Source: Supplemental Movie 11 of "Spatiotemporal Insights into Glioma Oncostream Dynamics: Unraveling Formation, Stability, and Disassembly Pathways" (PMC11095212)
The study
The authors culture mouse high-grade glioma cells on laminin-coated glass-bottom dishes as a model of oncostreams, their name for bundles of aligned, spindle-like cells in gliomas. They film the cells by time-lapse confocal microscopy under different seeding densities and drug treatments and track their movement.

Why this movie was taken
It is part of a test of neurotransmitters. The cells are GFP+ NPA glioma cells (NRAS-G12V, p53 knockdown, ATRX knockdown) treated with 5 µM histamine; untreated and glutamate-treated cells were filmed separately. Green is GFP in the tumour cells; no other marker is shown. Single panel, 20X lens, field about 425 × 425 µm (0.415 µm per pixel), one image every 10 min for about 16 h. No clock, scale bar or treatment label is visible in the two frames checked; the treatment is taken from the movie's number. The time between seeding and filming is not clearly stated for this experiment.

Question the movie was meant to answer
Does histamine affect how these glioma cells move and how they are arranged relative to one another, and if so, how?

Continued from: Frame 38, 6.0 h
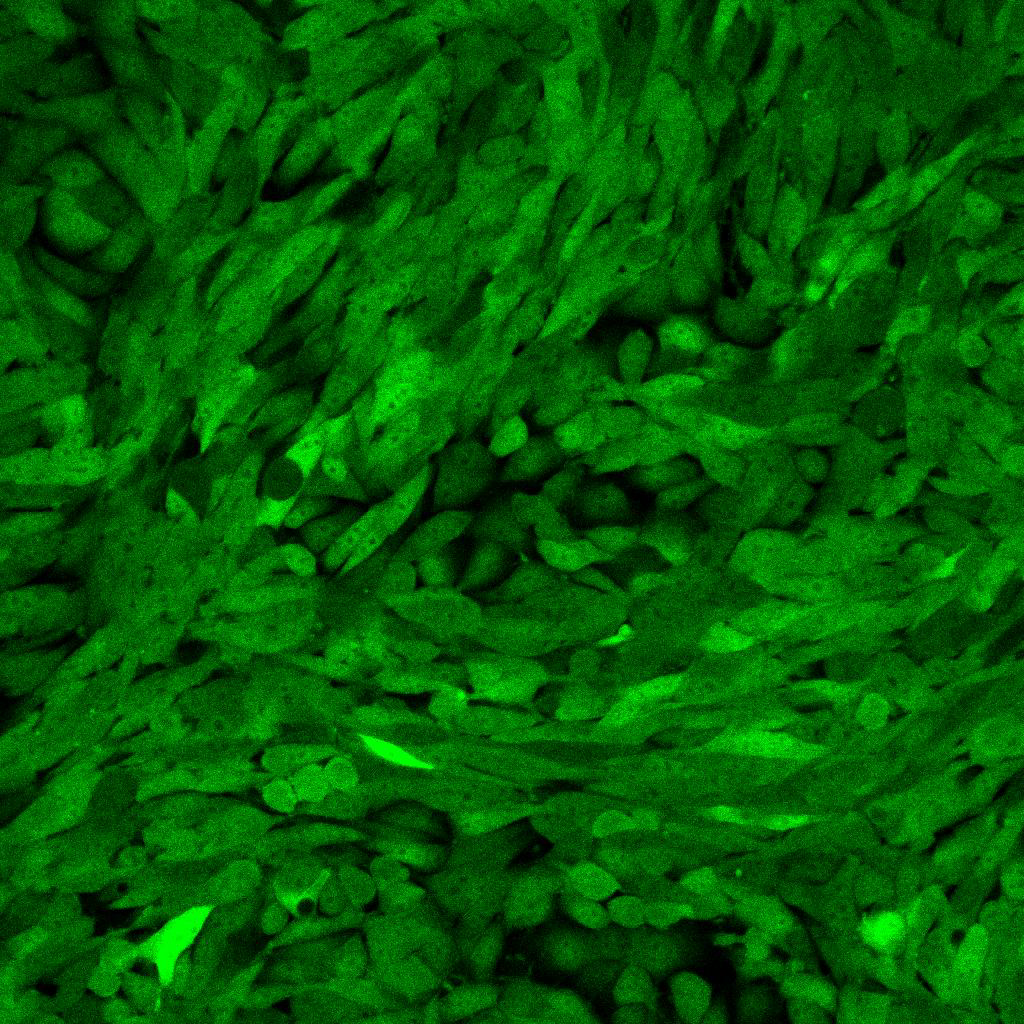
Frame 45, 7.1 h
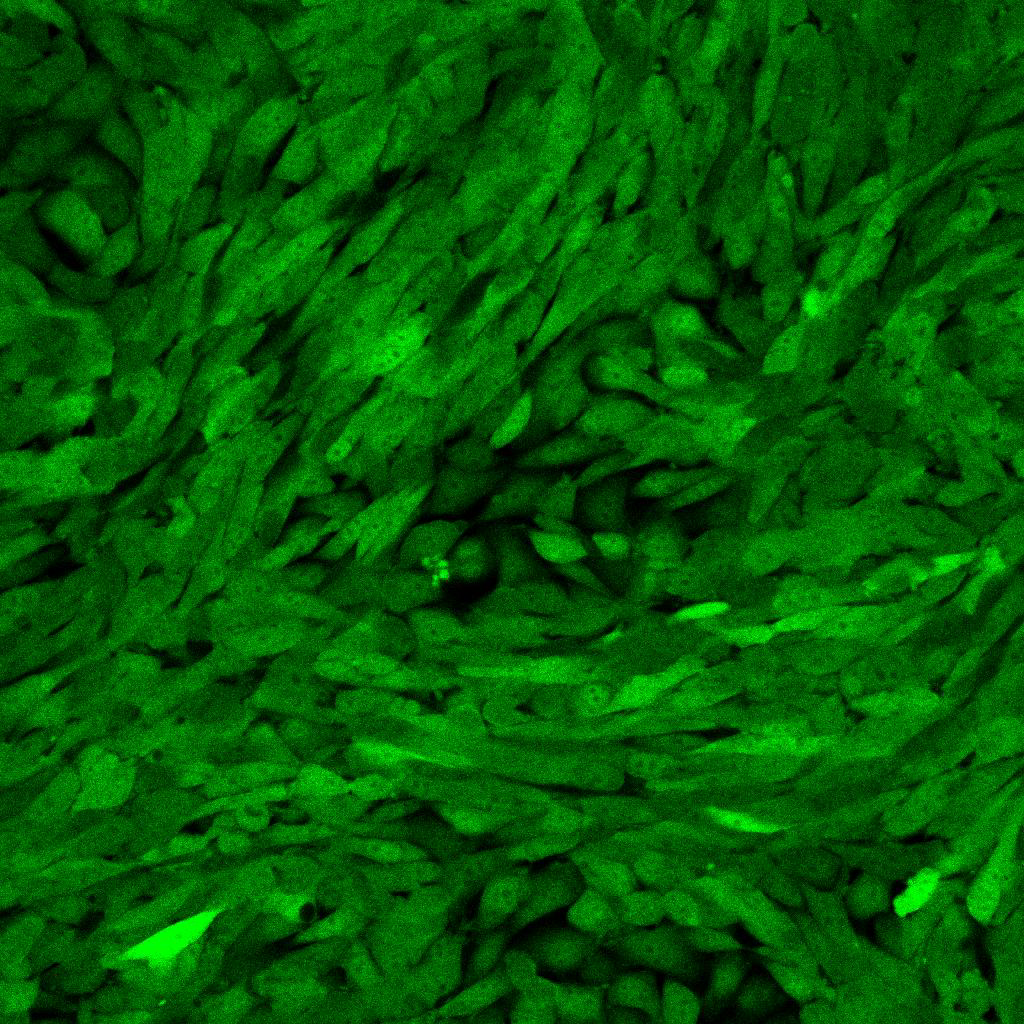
The glioma sheet loses a cell in the loose region above the oncostream-like band. Two cells lie side by side there until 6.8 h; by 6.9 h a cluster of bright beads and a gap have appeared beside a surviving rounded cell, and by 7.1 h the beads are separating. Such rapid breakup fits apoptosis, in which caspases activate ROCK and actomyosin contraction divides the cell into bodies, though no death marker confirms it.

Farther above the band, the small bright remnant at the smooth ball's old site never leaves: it is 5–7 µm wide until 6.8 h and about 9 µm at 7.1 h. A rounding cell end that shrinks and swells in place fits this better than an extruded cell drifting away.

In the oblique domain, the bright cell thins to a sliver along its dim, elongating neighbour by 6.5–6.8 h and is then no longer distinct. This favours squeezing past over engulfment.

The strongly expressing cell below the band swings from steep to shallow, closer to the band's local axis, probably guided by neighbours. The compact bright cell farther along becomes elongated and lobed, shifting about 20 µm. The tight cluster at the band's edge spreads and blends in, as daughters would. The band shows no visible disassembly; one steering cell cannot show a histamine effect.

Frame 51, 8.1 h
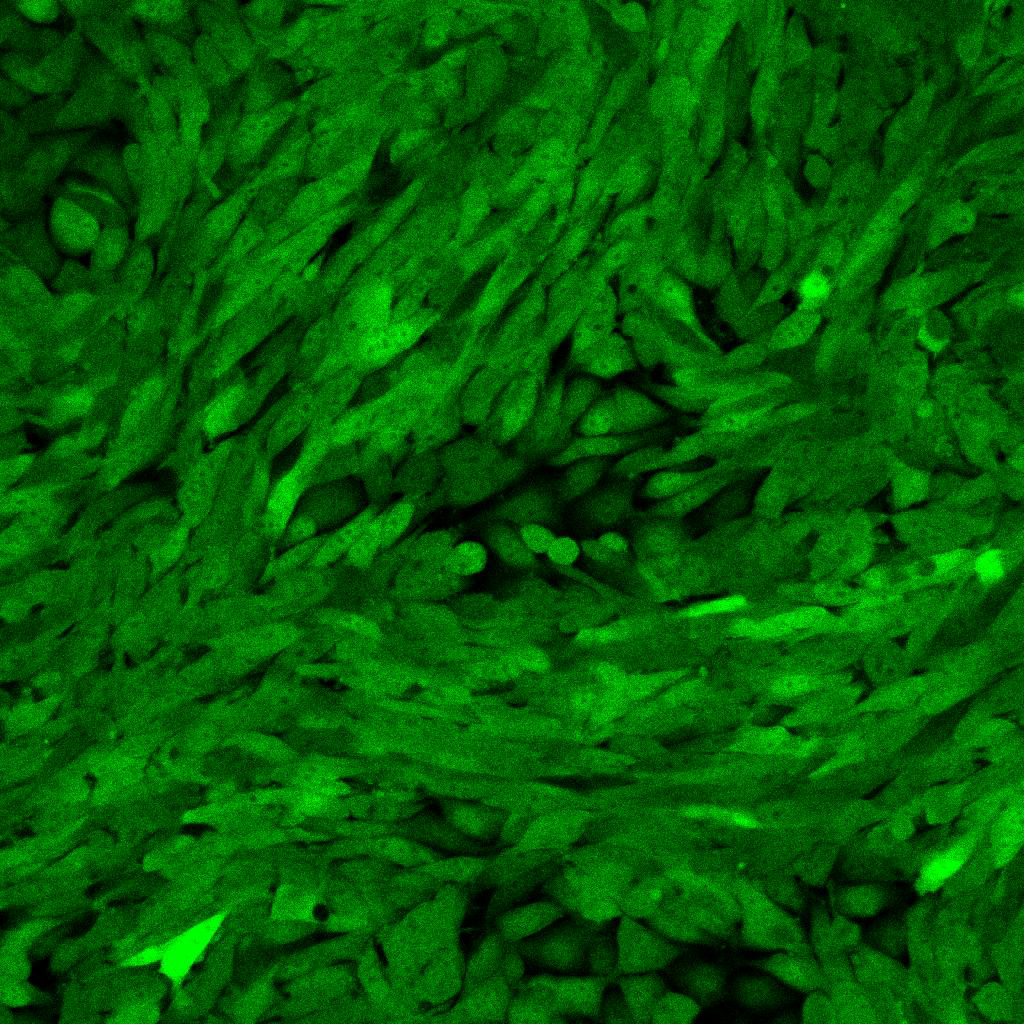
The glioma sheet divides again, this time in the loose region above the oncostream-like band. A lens-shaped cell rounds up at 7.3–7.4 h and shows a thin dark bar at 7.4 h, probably the chromosome plate excluding GFP. At 7.6 h a second body already lies beside it while dark material still fills the first, and from 7.8 h they are two matched, touching balls about 11 µm wide. Mitotic cells generally round up by loosening adhesions and tightening cortical actomyosin; the bar followed by matched bodies within about 20 minutes makes division the best reading.

Next to them, the apoptotic-looking beads fade. A few bright spots lie within the outline of a broad neighbouring cell at 7.8–7.9 h, so engulfment is likely for part of the debris, though overlap in depth is possible. The surviving cell stays round.

A strongly expressing cell at the band's end compacts into a bright body by about 7.3–7.6 h, and the bright end above the band swells to about 11 µm by 8.1 h at the earlier ball's site. Mitosis, detachment or death remain possible for the first.

The strongly expressing cell below the band sprouts a second arm and becomes three-pointed by 8.1 h, probably probing new directions, so its earlier turn was not lasting alignment. The band holds its orientation, with no visible histamine-linked loss of order.

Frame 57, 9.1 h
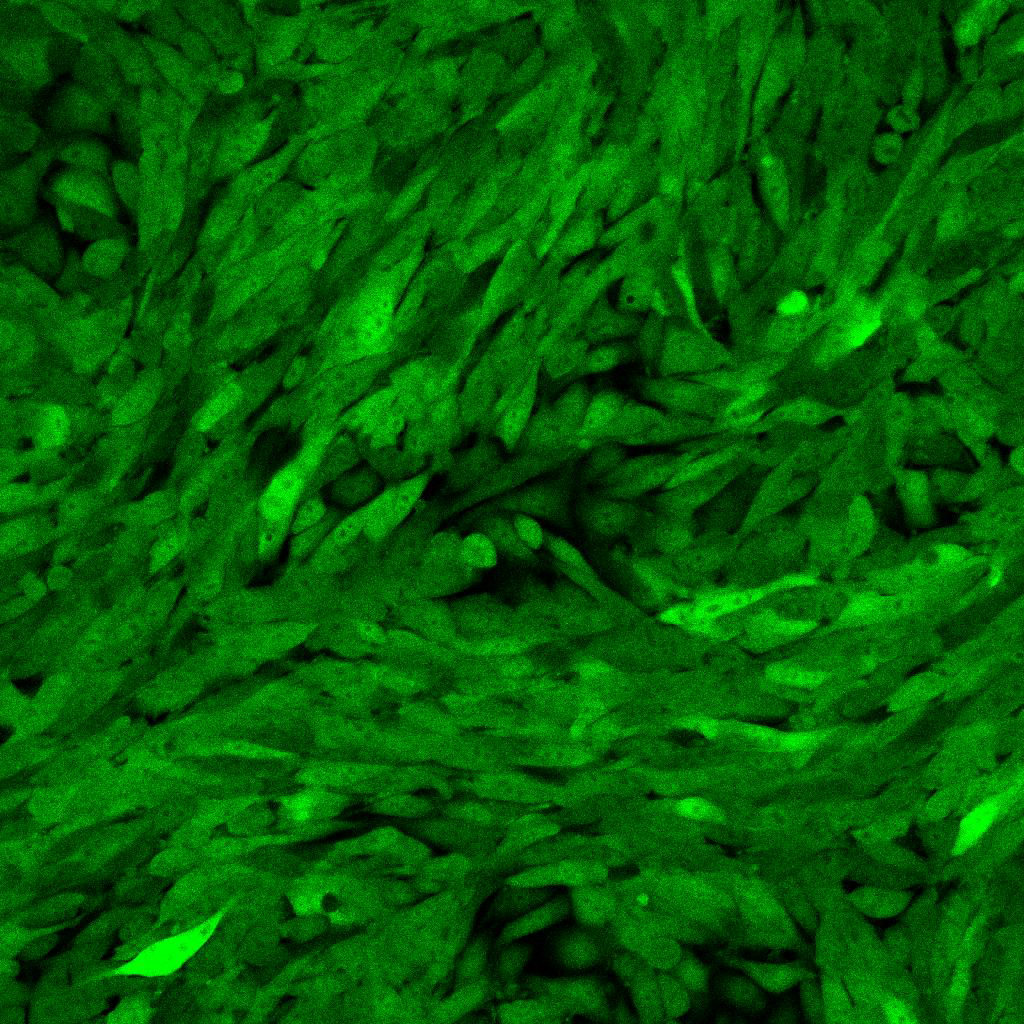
The glioma cell that divided by 7.6–7.8 h now behaves like a live daughter pair. One ball starts to taper by 8.4 h and is a spindle by 8.6 h, reaching about 40 µm and pointing toward the oncostream-like band, while its probable sister is still a short oval. After mitosis, cells generally rebuild integrin adhesions and protrude again, and this supports division over death.

In the band, a narrow, strongly expressing cell spreads mostly from 8.4 h into a broad cell about 65 µm long, its nucleoli becoming visible as it flattens or enters focus. Below, a bright spindle travels roughly 25 µm along its long axis. The three-pointed cell draws in its extra arm, mostly after 8.7 h, returning to two poles.

The compact bright body above the band stays undivided for over an hour, making mitosis less likely; the one at the band's end dwindles, perhaps leaving the field. Gaps widen nearby, probably by contraction. The band stays aligned, giving no visible sign of histamine disrupting it.

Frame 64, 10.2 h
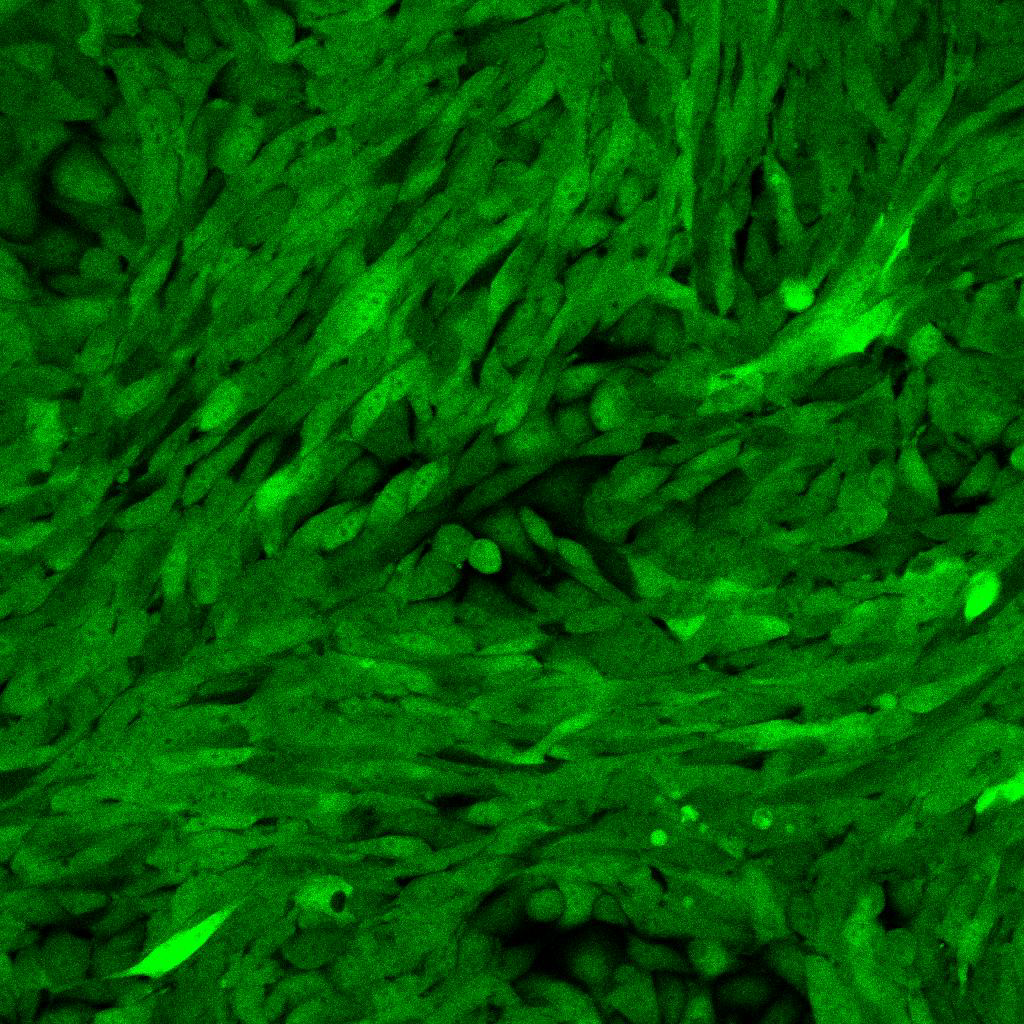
The glioma sheet both loses and re-spreads cells while the oncostream-like band holds its alignment. In the band's lower part, a bright oval cell dims slightly by 9.7 h, broadens and brightens at 9.9 h, condenses into a lobed body at 10.0 h and is a scatter of beads by 10.2 h. A small rounded body near it turns ring-like by 9.9 h, so more than one cell may contribute. This fits apoptotic contraction and fragmentation, here inside the aligned band, and the surrounding cells keep their orientation.

Above the band, a strongly expressing cell spreads from about 9.4 h into a ragged streak roughly 100 µm long. Its far tip sharpens only by 10.0 h, and a neighbour may overlap it. Actin-driven protrusion at both ends would produce this stretch.

The 65 µm band cell thins by 9.7 h, its edge becoming beaded, and by 10.2 h leaves a small triangular body and diffuse patches; retraction, fragmentation or overlap could explain this. Nearby, a bright compact cell appears at the field edge by 9.7 h.

The short daughter lengthens slightly, still slower than its sister. Without an untreated comparison, this death cannot be assigned to histamine.

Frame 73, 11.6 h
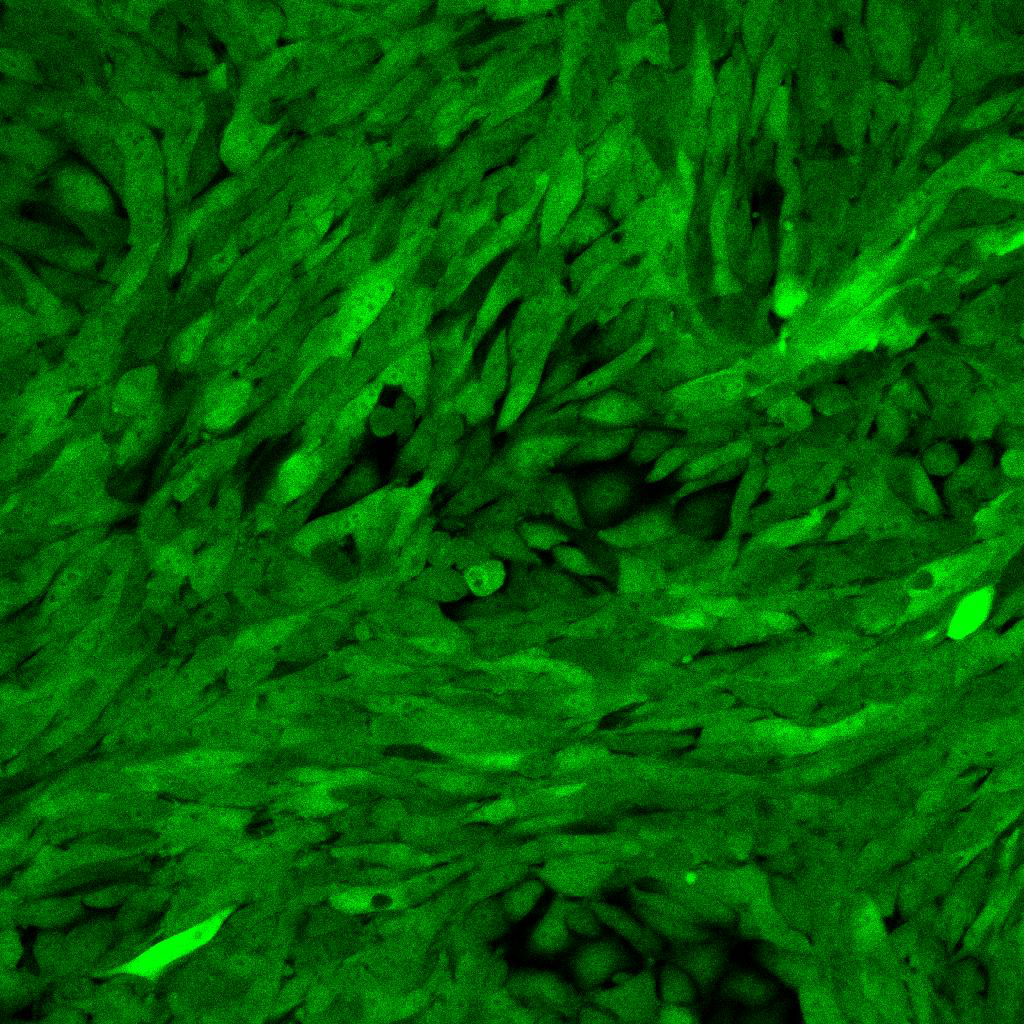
The glioma sheet continues local turnover while the oncostream-like band stays aligned. Debris from the cell that broke up in the band mostly disappears by 10.7 h and the site is filled, through engulfment by neighbours or loss from focus.

In the loose region above, a smooth round cell shrinks until about 11.0 h, then becomes a larger, ring-like body with a bright interior at 11.3 h and dark spots at 11.6 h. Vacuolation in a dying cell or one cell engulfing another could produce this; its lack of division argues against mitosis.

In the oblique domain, a cell draws out into a long spindle by 11.0 h, then broadens into a forked shape by 11.6 h, so elongation is reversible. Its strongly expressing neighbour stretches, then shortens after 11.3 h. Nearby, a dim cell rounds and a gap opens, probably as adhesions release.

The bright spindle below the band barely moves, while a vacuole-bearing cell advances about 17 µm along it. This uneven motility shows no clear histamine effect.

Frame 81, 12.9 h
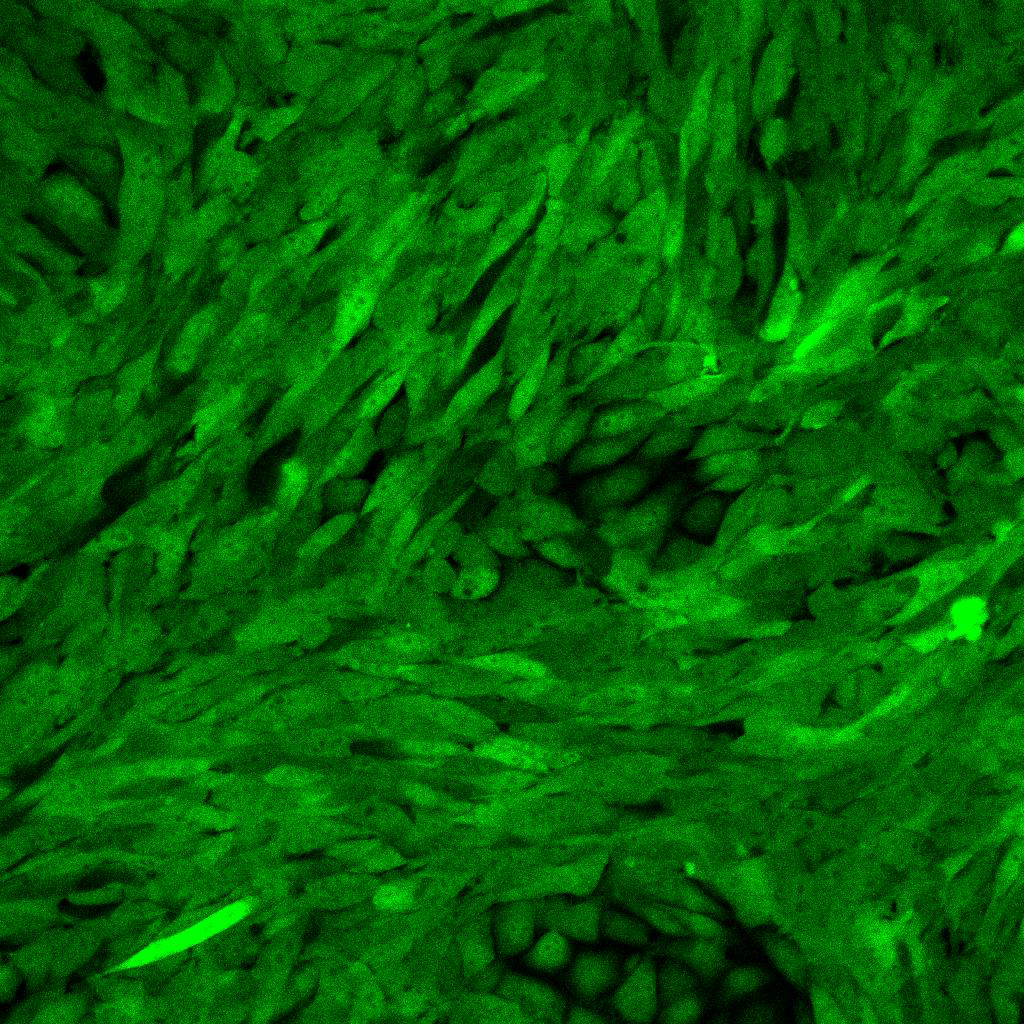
The glioma sheet is still dividing. In the oblique domain, a bright cell lying along its neighbours' axis shows two dark bars set apart along its length at 12.1 h, and by 12.3 h a waist narrows between them. Condensed chromosomes exclude soluble GFP, so this is probably anaphase followed by cytokinesis, with the daughters laid out along the domain's own axis.

Above the oncostream-like band, a broad, fan-like bright area narrows mainly after 12.4 h, leaving a sharp rod; one cell probably contracts, or overlapping cells separate. Beside it, a cell draws in its tail and becomes a teardrop by 12.8 h, its blunt end having moved about 10 µm.

The bright spindle below the band thins and lengthens by roughly 10 µm, its tip advancing while its rear stays put. That fits protrusion ahead of an anchored rear, before any haul forward. The compact bright cell at the band's end is smooth until 12.8 h, then lobed at 12.9 h; blebbing from cortical contraction is likely, and death is possible.

The ring-like body persists and dims, which weakens the dying-cell reading without proving engulfment. Polygonal cells in the lower pocket pack closer, partly filling its gaps. Histamine still produces no visible loss of band order, nor does it stop division.

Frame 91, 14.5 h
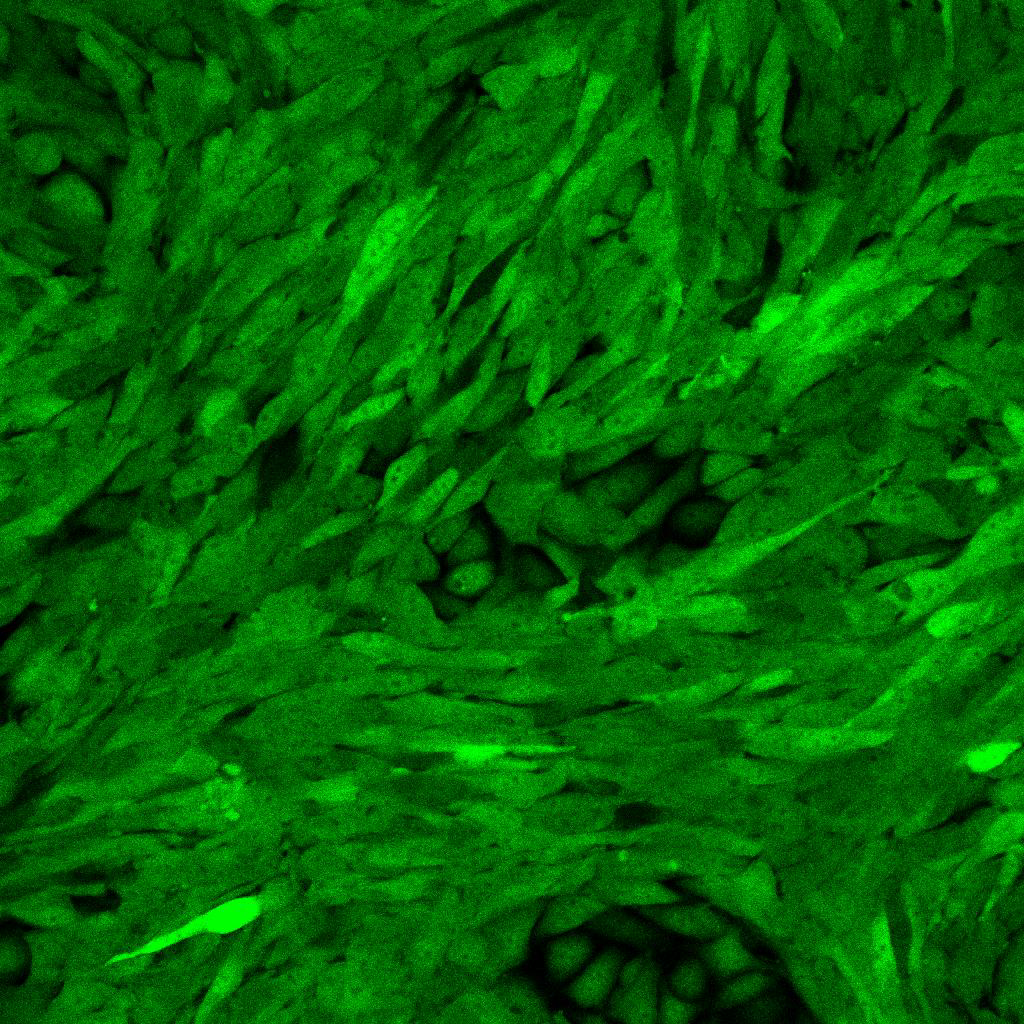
The glioma sheet now shows cells stretching between separated ends. Below the loose region, a broad cell sends a thin process obliquely away from the oncostream-like band, reaching its final length by about 13.7 h. Its tip then holds position as the process straightens, and a second thin extension appears at the opposite pole by 14.1 h. This suggests actin-driven protrusion followed by anchorage and tension, more than migration.

The bright spindle below the band pools its cytoplasm into a club-shaped front by 14.2 h, while its narrowing rear stays put, so no haul forward has followed yet.

In the band, small rounded bodies near 14.2 h become a bead cluster by 14.5 h, which fits apoptotic fragmentation. The lobed cell at the band's end remains irregular until 13.4 h, then gives way to a smoother, dimmer oval. Transient blebbing fits if this is the same cell.

Gaps reopen around the lower polygonal pocket, reversing its earlier filling. The band stays aligned, with no visible histamine-linked disruption.

